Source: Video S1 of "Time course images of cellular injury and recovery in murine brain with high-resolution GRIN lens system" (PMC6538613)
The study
The authors implant a small gradient-index (GRIN) lens in the mouse brain and image through it with a multiphoton microscope, so that fine cell features can be followed in living, anaesthetised mice before and after brain injury (fluid percussion injury or ischaemic stroke).

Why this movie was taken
It belongs to the stroke part of the work. The mouse is Cx3cr1-tdTomato, in which microglia express a red fluorescent protein, shown here in greyscale. Stroke was modelled by middle cerebral artery occlusion (MCAo, 60 min with a filament, then reperfusion); the methods give post-stroke imaging at about 20–24 h, though the movie's own time point is not stated. Single panel: a time-lapse of a cortical field that includes a blood vessel, which is not marked in the frames. The lens was implanted into cortical layer 5; tdTomato was excited at 1020 nm. There are 200 frames; frame interval and total duration are not given and no clock is printed. Scale bar 10 µm.

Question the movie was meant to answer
Can the lens system record cell dynamics in the living cortex after MCAo, and what, if anything, do labelled cells do in the tissue and in the vessel?

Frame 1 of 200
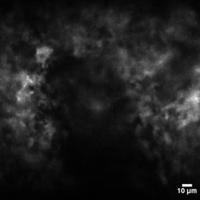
This is cortex injured by a temporary loss of blood flow, viewed through its resident immune cells. In healthy cortex, microglia keep their cell bodies nearly still while fine processes sample synapses, neurons and vessel walls. After ischaemia, ATP and other signals from stressed cells draw those processes in; over hours to a day, microglia elsewhere shorten and thicken their branches, and some become rounded and phagocytic. Cx3cr1 is also active in perivascular macrophages and many circulating monocytes, so tdTomato alone cannot separate microglia from blood-derived cells. The movie tests whether such cells move in the tissue or pass through or stick in the vessel.

Here the labelled cells look clustered rather than evenly tiled. One compact cell, about 15 µm across with only a short stub below it, borders a large dark area, and brighter, irregular clumps lie on both sides of that area. Few long, fine branches can be followed. This fits reactive microglia, but blur from out-of-focus cells could also hide branches, and there is no pre-stroke view for comparison. The dark areas contain little tdTomato: the vessel lumen probably lies in one, though lost tissue or poor optical access could look the same. One still frame cannot show flow or motility.

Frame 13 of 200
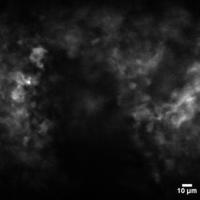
The labelled cells mostly hold their places relative to one another, so nothing yet shows migration through the tissue or transport in a vessel. The compact cell, the clumps beside it and the cells across the dark area all shift the same way by about 6 µm. Independent crawling would change their spacing, so the cortex is probably drifting under the lens, perhaps with pulse, breathing or slow swelling.

A rounded body about 7–8 µm across becomes distinct among the cells across the dark area by frame 7, with a smaller one nearby, and both then drift with their neighbours. They could be small rounded cells or thick microglial processes seen end-on. Because they sharpen in place with no visible path in, arrival from elsewhere is unlikely; a slight change in depth or local rounding-up of a cell could each do this. The compact cell's stub now looks like a short, knobbed process, which may be growth or a new optical slice. The dark areas show no clearly travelling cell.

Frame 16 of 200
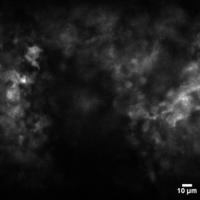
A small labelled body appears inside the large dark area and moves independently of the cortex. Faint and about 6–8 µm across, it lies near the compact cell's end of that area in frame 15 and about 6 µm farther along it in frame 16, while the tissue shifts only about 1 µm. It could be a blood-borne leukocyte passing through a lumen, or a cell at its wall, but two sightings cannot identify it.

The other labelled cells show no independent migration. The compact cell, the bright cells below it and the cells across the dark area move together by about 4–5 µm over the interval, so the cortex carries them. The two rounded bodies keep their spacing, and a third sharpens where a faint spot already lay.

The tissue is probably also shifting slightly in depth, because fine structures sharpen in widely separated places together: a long curved strand along the bright clump, and a faint line where there was only a short dash. These are probably microglial processes, and they weaken the first note's suggestion that fine branches are scarce. The compact cell's process now tapers to a thin tip, but a faint tip was already present, so outgrowth is not established.

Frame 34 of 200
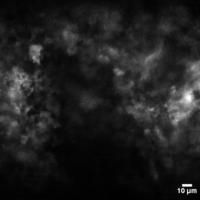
Labelled cells and their branches change outline while their positions in the cortex hold. The tissue rocks back and forth by about 3 µm and ends only 2–3 µm from where it was, yet the compact cell's process blunts, the curved strand along the bright clump fades, the cells below the compact cell become a fine lacework, and an oblique strand sharpens across the dark area. Microglial processes can reorganise in this way, and a slow drift in depth would also bring new slices into view. The separate groups do not speed up and slow down together, so a shared jump in depth is not a sufficient explanation.

Two of the rounded bodies fade almost in place, the smaller by about frame 25 and the larger by frame 31, while a paired body brightens beside them from about frame 22. Cells detaching and arriving could look similar, but no path connects them.

One knot in the bright clump brightens steadily from about frame 25. It is probably a cell body entering focus or gathering its cytoplasm; tdTomato does not report activity, so this is not evidence of activation. A stationary haze persists within the dark area, perhaps a labelled cell out of focus; no cell clearly travels there.

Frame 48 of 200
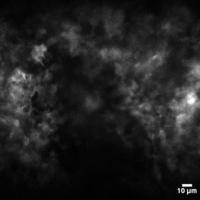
The injured cortex keeps sliding under the lens, and most labelled cells ride with it rather than crawling. The compact cell, the brightest cell across the dark area and the faint haze between them all shift the same way by about 3–4 µm. The haze I called stationary therefore moves with the tissue, as an out-of-focus cell embedded in it, or one held at a vessel wall, would; neither is confirmed.

Two things break this pattern. An elongated body about 11 by 4 µm shows for one frame (36) inside the dark area and is gone in the next, as a cell passing through would be, though one frame gives no path. From about frame 43 a bright knob on the far edge of the dark area glides along that edge by about 7 µm relative to its neighbours; a crawling cell or a moving process tip could do this.

The bright knot condenses into a rounded body about 9 µm across, strengthening its reading as a cell body. The paired rounded body fades in place by about frame 41, with no visible departure. From about frame 41 the compact cell becomes lobed, with fine spikes at its lower edge. Microglia can extend such filopodia; a new optical slice could also show them, and the separate cells do not change in step.

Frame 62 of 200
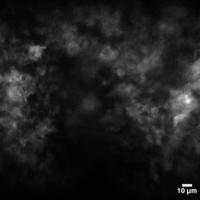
The labelled cells still mostly ride with the cortex: the compact cell, the bright body and the haze in the dark area all shift the same way by about 3 µm, keeping their spacing. The knob on the far edge of the dark area is the exception, moving about another 6 µm along that edge by about frame 51 before it merges with a neighbouring streak. It is probably a crawling cell or the tip of a moving process.

The compact cell loses its lower spikes and shows one side spike by frames 60–62 while the loop on the oblique strand blurs. The field also becomes slightly less sharp, so some depth drift is likely, but filopodia could turn over like this as well. The bright body shrinks to a small spot within a broader labelled mass, so the 9 µm "cell body" may be only part of a larger cell or cluster. Below it, a thick, bent process sharpens from about frame 55.

Around frames 57–62, a clump bordering the dark area resolves into a ring about 15 µm across with a dim centre. Microglia can wrap capillaries or dying cells and can hold large phagosomes; any of these could give a ring, but a chance arrangement of processes could too.

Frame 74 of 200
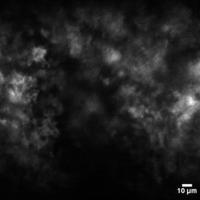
The labelled cells still travel with the cortex: the compact cell, the bright body and the haze shift the same way by about 3–4 µm. No cell visibly crosses the dark area.

The ring fills in from about frame 68 and becomes a solid rounded body of about 15 µm by frame 74. A microglial sleeve around a capillary running along the optical axis should stay hollow as focus shifts, so that reading weakens. A rounded cell or cluster, hollow at one depth and solid at the next, fits, and so does a cell drawing its processes together. Closure of a phagocytic cup could look similar, but no engulfed target is visible.

Other structures change too: the compact cell loses its side spike by about frame 70, the bent process becomes an oblique bar, and the clump below the compact cell resolves into branching lacework. They do not change in step, so local remodelling is as likely as a shared new slice. Two small spots beneath the former ring shift only about 1 µm, lagging their neighbours; they are probably slanted processes cut at successive depths, though slight movement of their own is possible.

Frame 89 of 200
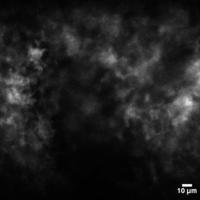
Labelled cells still travel with the cortex: the compact cell, the bright body, the haze and the solid body that replaced the ring all shift the same way by about 3–5 µm. No cell clearly crosses the dark area.

That solid body becomes more angular, and from about frame 84 a thin, bent strand resolves beside it, seeming to join a long oblique band by frame 89. If they connect, the body is a microglial soma with a branch rather than the rounded cell I favoured, though overlapping cells could look the same. The band borders a second dark zone; microglia and perivascular macrophages often line vessels, but no flow identifies a lumen.

The two small spots beneath the body give way to curved segments, supporting slanted processes. The compact cell gains short spikes by frames 87–89 while the lacework below it softens. The field loses a little sharpness, so focus contributes, but the groups do not change in step and short filopodia could be growing. A small spot sharpens in place near the bright body by frame 87, without a visible approach.

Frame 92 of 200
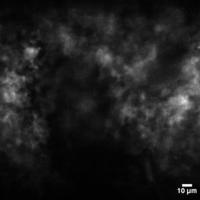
The cortex is carrying its labelled cells sideways quickly: the compact cell, the bright body, the haze and the solid body all move the same way by about 4–5 µm in three frames, more than the net shift of the previous fifteen. The steps are fairly even, so breathing, a slow vascular rhythm or settling of the tissue could drive them, but without a clock the source is a guess.

The bent strand breaks up from frame 90, leaving a short segment under the solid body, which now looks two-lobed. Its supposed link to the oblique band is therefore less certain, and the body could be two overlapping cells. The compact cell loses some spikes over the same frames. Fine outlines change no faster during this slide than before it, so the slide does not seem to bring a large jump in depth; a small focal change and retraction both remain possible.

The second dark zone keeps its width, giving no sign of a vessel dilating or narrowing. A faint, straight rod about 20 µm long, probably a microglial process, becomes clearer below the lacework-like cells and moves with them, so it is not a cell in flow.

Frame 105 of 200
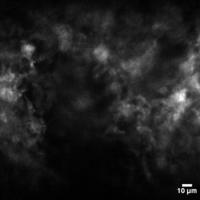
The labelled cells are still carried by the cortex: the compact cell, the bright body, the haze and the solid body all shift the same way by about 4–5 µm. No cell visibly crosses the dark area. A small oval body at the edge of the second dark zone stays there, so it is not free in flow, though it could be a wall-associated cell or a process seen end-on.

The compact cell shows a slender, forked process again from about frame 99, on the side where its earlier process faded. The solid body loses its two-lobed look and rounds to about 15 µm, so the two-cell reading weakens. Fine strands also sharpen along the lacework by frame 101. These cells could be extending branches, since they do not change in step, but a slightly different focal slice is not excluded.

The small spot near the bright body gives way to a curved strand by frames 103–105. It was probably a process cut across, now seen along its length; a forming phagocytic cup is possible, but no target is visible.

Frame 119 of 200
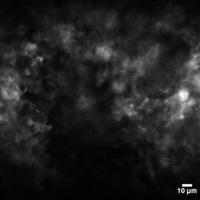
The brightest labelled cell now reads more clearly as a microglial soma with a branch. Its angular body rounds to about 10 µm by frames 114–117, and from about frame 112 a thin strand resolves beneath it, ending in a bright spot about 20 µm away. The spot could be a bulbous process tip, as reactive microglia can form, or a bend seen end-on. It sharpens within already labelled material, so outgrowth is not shown.

The compact cell dims while its process condenses into a brighter knot that looks detached by frame 117, and the lacework breaks into dots and short segments. The compact cell and the lacework do not change in step, so retraction or fragmentation of branches is as plausible as a shared drift in depth.

The cortex carries these cells only about 3 µm sideways. The small oval body at the second dark zone thins to a slanted streak by frame 119, so it was probably a process rather than a wall-associated cell. No cell visibly crosses either dark area.

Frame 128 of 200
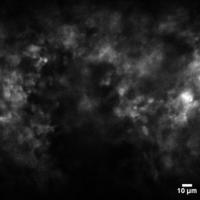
The cortex again carries its labelled cells together: the compact cell, the bright soma, the haze and the solid body all shift about 3–4 µm the same way. No cell visibly migrates or crosses either dark area.

A rounded body about 12 µm across, between the solid body and the bright soma, briefly looks like a rim with a brighter interior at frames 121–122, then reduces to an angular spot about half as wide by frames 125–127. A dying cell can shrink and condense like this, a reactive microglial cell can change shape, and a slice passing from a soma to its edge or a process would look the same; its neighbours do not change in step, which leaves all three open. The solid body becomes angular again, and an elongated fragment about 9 µm long sharpens where a faint patch already lay.

The bright soma broadens, while the spot at the end of its branch merges into a wider labelled patch. This weakens my suggestion of a bulbous tip: the spot was probably part of a larger branching region or an overlapping cell.

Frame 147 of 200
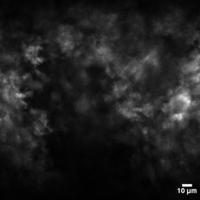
A labelled cell now travels along the edge of the large dark area, independently of the cortex. A faint fragment lies there until about frame 141, beside the cells between the two dark areas. At frame 142 a body brightens in the same place, rounds up, and moves away from the compact cell's end, reaching about 19 µm farther by frame 147 at a steady 4 µm per frame. It is about 8–10 by 5–6 µm, and the tissue on either side moves less than 1 µm relative to the haze meanwhile, so drift cannot carry it. A monocyte or other leukocyte moving along a vessel wall fits; a perivascular or tissue macrophage is also possible, since no lumen is marked.

The brightest labelled structure opens from a compact soma into a crescent around a dimmer interior. A pale arc appears beside the soma by frame 134, the patch below condenses by about frame 137, and by frame 147 they outline an incomplete ring roughly 18 µm across. Microglia can wrap a capillary or a dying cell, or hold a large phagosome, but no target is visible and the interior still carries tdTomato. Several cells or processes clustered around a space would look similar. The compact cell becomes ragged, and a spiky process sharpens at the lacework's edge by frame 141; a changing slice or remodelling could cause these.

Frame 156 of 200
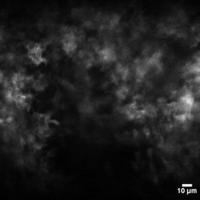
A microglia-like cell at the lacework's edge extends a process into the dark area. A nub appears on it at about frame 148, beside the earlier spiky process, then lengthens and curves smoothly until by frame 156 it is a hook about 10 µm long, its tip advancing roughly 1 µm per frame while its base stays put. Growth from a fixed base, frame after frame, is hard to explain by sideways drift and fits process extension better than focus, though a shallow tilt through the focal plane cannot be fully excluded. In other cortex, damage-directed microglial processes advance at about 1.6–2.6 µm/min (PMC6513965); without a frame interval, the rate here is unknown.

The body travelling along the opposite edge of the dark area goes about another 7 µm by frame 149, then is lost against the labelled tissue. It may have passed behind those cells, joined them or left focus.

The incomplete ring in the brightest labelled structure fills in from about frame 151, leaving two bright patches joined by a paler mass. Like the earlier ring, it does not stay hollow, so a sleeve around a vessel running along the optical axis becomes less likely. The compact cell turns star-shaped and loses its lower stub. The haze and solid body shift together by about 3–4 µm.

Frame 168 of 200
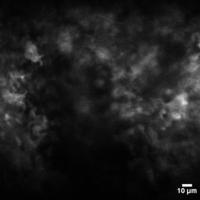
A second labelled cell shoots along the large dark area, on the side nearer the compact cell. An elongated body about 9–13 by 4–5 µm appears at frame 158, moves about 16 µm in two frames away from the compact cell's end, and is gone by frame 161, while the tissue barely shifts. Its shape and speed fit a leukocyte carried or rolling inside a vessel, but no lumen is marked. Neutrophils carry no Cx3cr1 reporter in blood after stroke (PMC5097435), so a monocyte is likelier.

A small rounded body roughly 8 µm across behaves differently. It brightens in place across the dark area between frames 158 and 162, then shifts about 4 µm with the cortex, keeping its place to within 2–3 µm. It could be a leukocyte held in the vessel, or a soma or process entering focus.

The hooked process keeps lengthening until about frame 162, its tip some 8 µm farther out and flattened, then fades by frames 164–168. A small ring below it opens into a curl by frame 168.

Beside the brightest cluster, a labelled ring about 10 µm across forms by frame 164 around a dark hole of 4–5 µm and persists to frame 168. A phagosome, a phagocytic cup or a wrapped capillary is plausible, though no target or flow is visible.

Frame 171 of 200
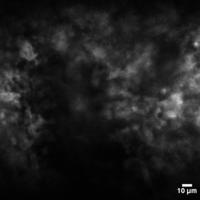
The cortex slides quickly again: the compact cell, the haze and the brightest cluster all shift the same way by about 5 µm in three frames, as fast as around frames 12–15 and 89–92. The gaps between these surges are uneven, so a simple regular rhythm is not shown; an intermittent vascular or postural push is possible, and without a clock slow sampling of breathing cannot be excluded.

On the edge of the dark area facing the brightest cluster, a labelled lump moves about 8 µm relative to its neighbours, again away from the compact cell's end. It could be another cell creeping along the margin, but it lies against bright tissue, and a process changing shape could look similar.

The small ring beside the cluster moves with it and keeps its dark hole, though its rim becomes uneven. The hole is therefore a space held within or between labelled cells, not something passing by. A phagosome, a wrapped capillary or a gap between processes all remain possible.

The rounded body inside the large dark area dims while moving with its neighbours, and by frame 171 only a faint elongated patch remains. Gradual fading in place without a visible exit fits a soma or process leaving focus better than a leukocyte released into flow.

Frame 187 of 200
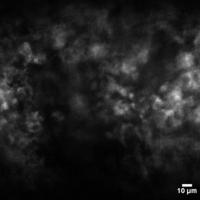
The gap held by the small ring beside the brightest cluster does not last. Its rim breaks up by about frame 176, and by frame 182 a bright, irregular fragment lies beside its former site. A stable phagosome or a microglial sleeve around an end-on capillary is therefore less likely than a gap between processes, though a collapsing phagosome could look similar.

The lump on the margin of the large dark area moves about 6 µm more until frame 174, still away from the compact cell's end, then is lost. Several separate groups change quickly together at frames 171–175, as the slide ends, so a shift in depth probably contributes there. Afterwards the compact cell narrows as a side knot brightens from about frame 176, the oblique band breaks into lobes, and the angular branch below the lacework becomes a ring with a dark centre by frame 182.

A thin process reaches from that branch into the large dark area around frames 176–179, ending in a small spot. The link fades by about frame 184 while the spot becomes a pale patch and keeps its place in the tissue until about frame 186. Extension followed by pinching-off and a slanted process leaving focus are both possible. The cortex ends only about 3 µm from where it was.

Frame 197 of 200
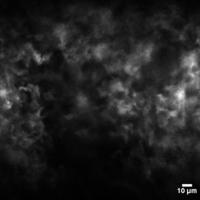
One labelled structure now moves differently from the surrounding cortex. The pale patch in the large dark area, left when the thin process lost its link, slides farther from the lacework by about 10 µm relative to the tissue between frames 187 and 197, mostly by frame 192, while the haze and brightest soma shift only about 4 µm the same way. So the patch no longer stays in place, as I described it. Its average of about 1 µm per frame resembles the advance of the earlier hooked process and is far slower than the bodies that passed along the dark area. A creeping cell or a detached or still-connected process tip could do this; a slanted process cut at successive depths would slide similarly. The patch also flattens.

Elsewhere the compact cell's body fades as its side knot becomes a bright V, the ring below the lacework opens into curved strands, and an arch about 15–20 µm wide resolves along the lacework from about frame 192. These groups do not change in step, so processes may be reorganising, but outgrowth is not established here. No cell clearly crosses either dark area.

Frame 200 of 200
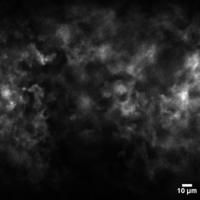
The cortex ends the movie in another quick slide, carrying its labelled cells with it: the V-shaped remnant of the compact cell, the haze and the brightest soma all shift the same way by about 3–4 µm in three frames. The pale patch in the large dark area now moves with them at the same pace, so whatever carried it ahead has stopped. A crawling cell that halts, a process tip that stops advancing or a slanted process no longer shifting in depth would all look like this.

Between the dark areas, a labelled body rounds to about 12 µm above a dark gap of roughly 6–7 µm. This could be a soma beside a phagosome or a capillary, but earlier rings did not last, and a focal change still explains it.

Over the movie, the lens resolves microglia-like cells and branches after stroke, and some movement is genuine: a process hooks out into the large dark area at frames 148–162, and discrete bodies pass along its margins at frames 142–149 and 158–160 while the tissue holds still. The direction they share fits a vessel, but no marked lumen proves it.

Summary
Microglia survey the cortex with fine processes. In other stroke studies, ischaemia makes them shorten branches, round up and engulf debris, while monocytes enter from the blood. Here, labelled cells cluster around a large dark area and the cortex carries them sideways together, up to about 20 µm from the start (frame 174), with quick slides around frames 12–15, 89–92, 168–171 and 197–200.

Against that drift, some cells move on their own. A rounded body travels about 26 µm along the dark area at frames 142–149, and an elongated one about 16 µm at frames 158–160. A process grows out from a fixed base at frames 148–162. Elsewhere, cell outlines change steadily: the compact cell gains and loses processes, and rings form at about frames 57–62 and 164–171, then fill or break up. Broad structures persist, and the rate of change neither follows the slides nor, over most of the movie, rises and falls together in distant cells. Remodelling is therefore at least as likely as depth drift, though steady slow drift is not excluded.

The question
Largely yes. The lens follows cell dynamics in living cortex after MCAo. In the tissue, microglia-like cells change shape and one extends a process; no soma clearly migrates through the tissue.

In the dark area, cell-sized labelled bodies pass while the tissue holds still. The two clear ones, and fainter ones at frames 15–16, 43–51 and 168–174, all move away from the compact cell's end. A shared direction fits a vessel, making the dark area the likely lumen, but no plasma marker confirms it. They are probably monocytes, since blood neutrophils lack the Cx3cr1 reporter (PMC5097435). Without a frame interval, speeds are unknown; without a pre-stroke or sham view, nothing can be attributed to stroke.

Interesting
1. The bodies at frames 142–149 and 158–160 advance about 4 and 8 µm per frame. If the hooked process advanced at published rates (1.6–2.6 µm/min, PMC6513965), they would move at roughly 6–20 µm/min, near patrolling monocytes in microvessels (about 12 µm/min, PMC5742122) rather than free flow. Confidence in independent movement is high; in crawling within a vessel, low to moderate. A timed recording with plasma dextran and a Ccr2 reporter would test this.

2. The hooked process extends into the dark area, and later a patch near the same branch slides about 10 µm relative to the tissue (frames 187–197), then stops. Microglia may be probing the vessel margin. Confidence in extension of the hook is moderate to high; for the patch, low. Rapid z-stacks would separate growth from a slanted process crossing focus.

3. Labelled rings surround darker spaces at frames 57–62 and 164–171, and a soma borders a gap at frame 200. These could be phagocytic cups, phagosomes or wrapped capillaries, or only gaps between processes. Confidence in engulfment is low. Dyes for dying cells and later CD68 staining of the same site would test this.

